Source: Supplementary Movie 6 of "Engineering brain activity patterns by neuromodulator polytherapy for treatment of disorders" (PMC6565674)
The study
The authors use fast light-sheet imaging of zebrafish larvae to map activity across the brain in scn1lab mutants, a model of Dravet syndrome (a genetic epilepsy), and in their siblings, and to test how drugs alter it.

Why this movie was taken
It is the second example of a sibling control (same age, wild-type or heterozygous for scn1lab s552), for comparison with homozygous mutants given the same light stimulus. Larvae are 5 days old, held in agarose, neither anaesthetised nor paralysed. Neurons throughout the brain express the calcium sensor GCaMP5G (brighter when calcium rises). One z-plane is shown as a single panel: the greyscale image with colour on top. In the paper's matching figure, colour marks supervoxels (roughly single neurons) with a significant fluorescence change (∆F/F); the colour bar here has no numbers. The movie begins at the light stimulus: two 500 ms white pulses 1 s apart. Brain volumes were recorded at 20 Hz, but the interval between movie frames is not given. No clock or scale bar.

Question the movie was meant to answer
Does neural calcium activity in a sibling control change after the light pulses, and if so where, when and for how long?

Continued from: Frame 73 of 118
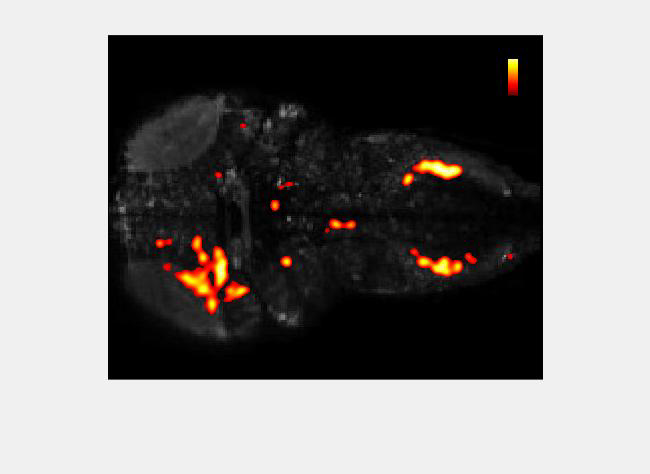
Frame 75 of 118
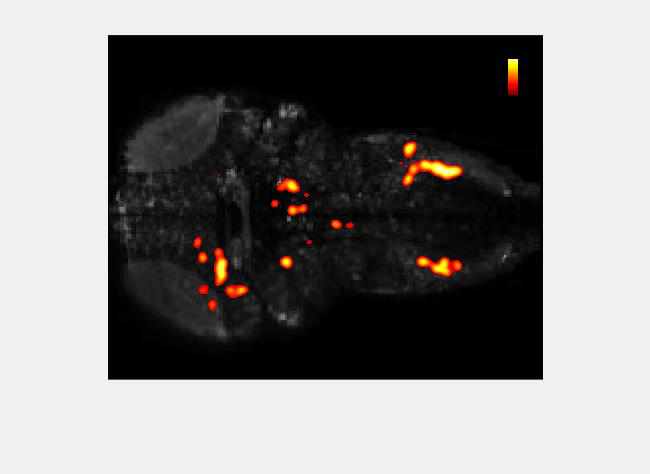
The sibling brain is shown again at an earlier stage of its decline, not firing anew. Frames 74 and 75 repeat frames 28 and 29: the lateral cluster behind the transverse band brightens, the pair nearer the midline appears and strengthens, the eye-forebrain remnant breaks into pieces, and the patch beside one marginal hindbrain group flashes on at the same step. These neurons therefore built up calcium once, not twice, and the sequence says nothing about feedback from a second movement or a quicker eye return.

The repeat does make one limit visible. The same sites are drawn dimmer than before, so colour level is not a fixed measure of ∆F/F in this movie; which cells are active, and in what order, is safer to read than how strongly they fire.

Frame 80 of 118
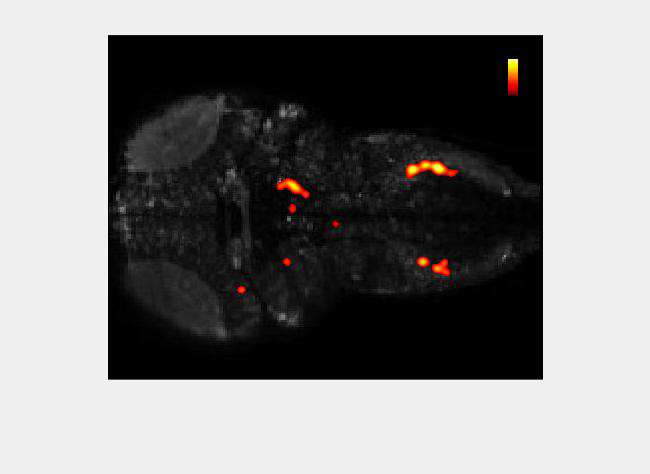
The sibling brain is still being replayed: frames 76-80 show the wind-down of frames 30-34 a second time, cell for cell. The near-midline pair drops out before its lateral neighbours, the lone cell and midline spots dim, the marginal groups break up, and the eye-forebrain remnants shrink to one spot, all in the original order.

This matching order is one event seen twice, so it cannot support the idea that near-midline cells adapt sooner or receive weaker drive; a single example remains. It also adds no evidence for an ensemble that fires repeatedly in this fish. No new firing, movement or seizure-like discharge can be read from these frames.

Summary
In a zebrafish larva, light normally excites the retina, which drives visual centres and then hindbrain premotor neurons. Inhibition and adaptation limit the spread, and GCaMP5G signal outlasts the firing. This sibling's brain starts sparsely active (frame 1), then shows a brief patchy rise at frames 3-4 that is mostly gone at 5. A wider bilateral rise follows at 15. By 16-17 a saturated eye-forebrain signal, a near-midline group behind the transverse band (midbrain or front hindbrain) and paired marginal hindbrain groups dominate, probably accompanying a movement or swim attempt. These subside at different rates through frame 35, the marginal groups lasting longest, while a new local episode behind the transverse band peaks around 29-34. Small sets of neurons there then take turns at 36-72, through shared input or spontaneous firing. Frames 73-118 repeat frames 27-72 with slightly dimmer colours, so they add no events. No brain-wide, seizure-like discharge appears.

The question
Partly. Calcium activity does change after the pulses: briefly around frames 3-4 in one eye, the front forebrain, the transverse band and the hindbrain margins, then strongly at 15-17 in the eye-forebrain area, near the midline and at the hindbrain margins. The larger response fades by about frame 35, and sparse local activity continues to the last original frame, 72. Frames 1, 17, 26 and 55 show this best. The two mutant movies also begin their first large rise at about frame 14-15, which favours a stimulus-timed response at 15, and there cells light across much of the brain and hindbrain, whereas here most tissue stays quiet. The other sibling's first large rise comes at frame 3, so the timing is not universal. The movie cannot show that light caused each change: it has no pre-stimulus frames or frame interval, its anatomy is a still picture that cannot reveal movement, and the colour scale is not constant. One plane and four fish limit the answer further.

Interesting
1. The frame 16-28 pattern is not unique to this fish. In the second mutant movie, frames 46-60 show a similar combination in roughly mirror image: one eye and its adjacent forebrain, a short midline row at the brain's narrowing, and paired marginal hindbrain groups. This may be a stereotyped motor or gaze event with left and right versions. I am moderately confident of the resemblance but not of its cause, since movement could repeat too. Tail and eye tracking, with and without paralysis and with fictive-swim recording, would separate these.

2. Activity behind the transverse band shifts between small sets of cells and sometimes between sides, but both sides are also active together (37, 55). One site there leads at frames 3-5, 50-57 and 65-66. This could be a loosely coupled turning-related circuit. My confidence is low. Longer recordings with cell-type markers, correlation analysis and local silencing would test it.

3. Sites lit by the same event fade at very different rates: the near-midline cluster is almost silent by frame 26, while the marginal groups hold their size until about 30. Continued firing, calcium load or a held posture could explain this. Confidence is low with one example. Voltage imaging or patch recording could separate firing from calcium clearance.

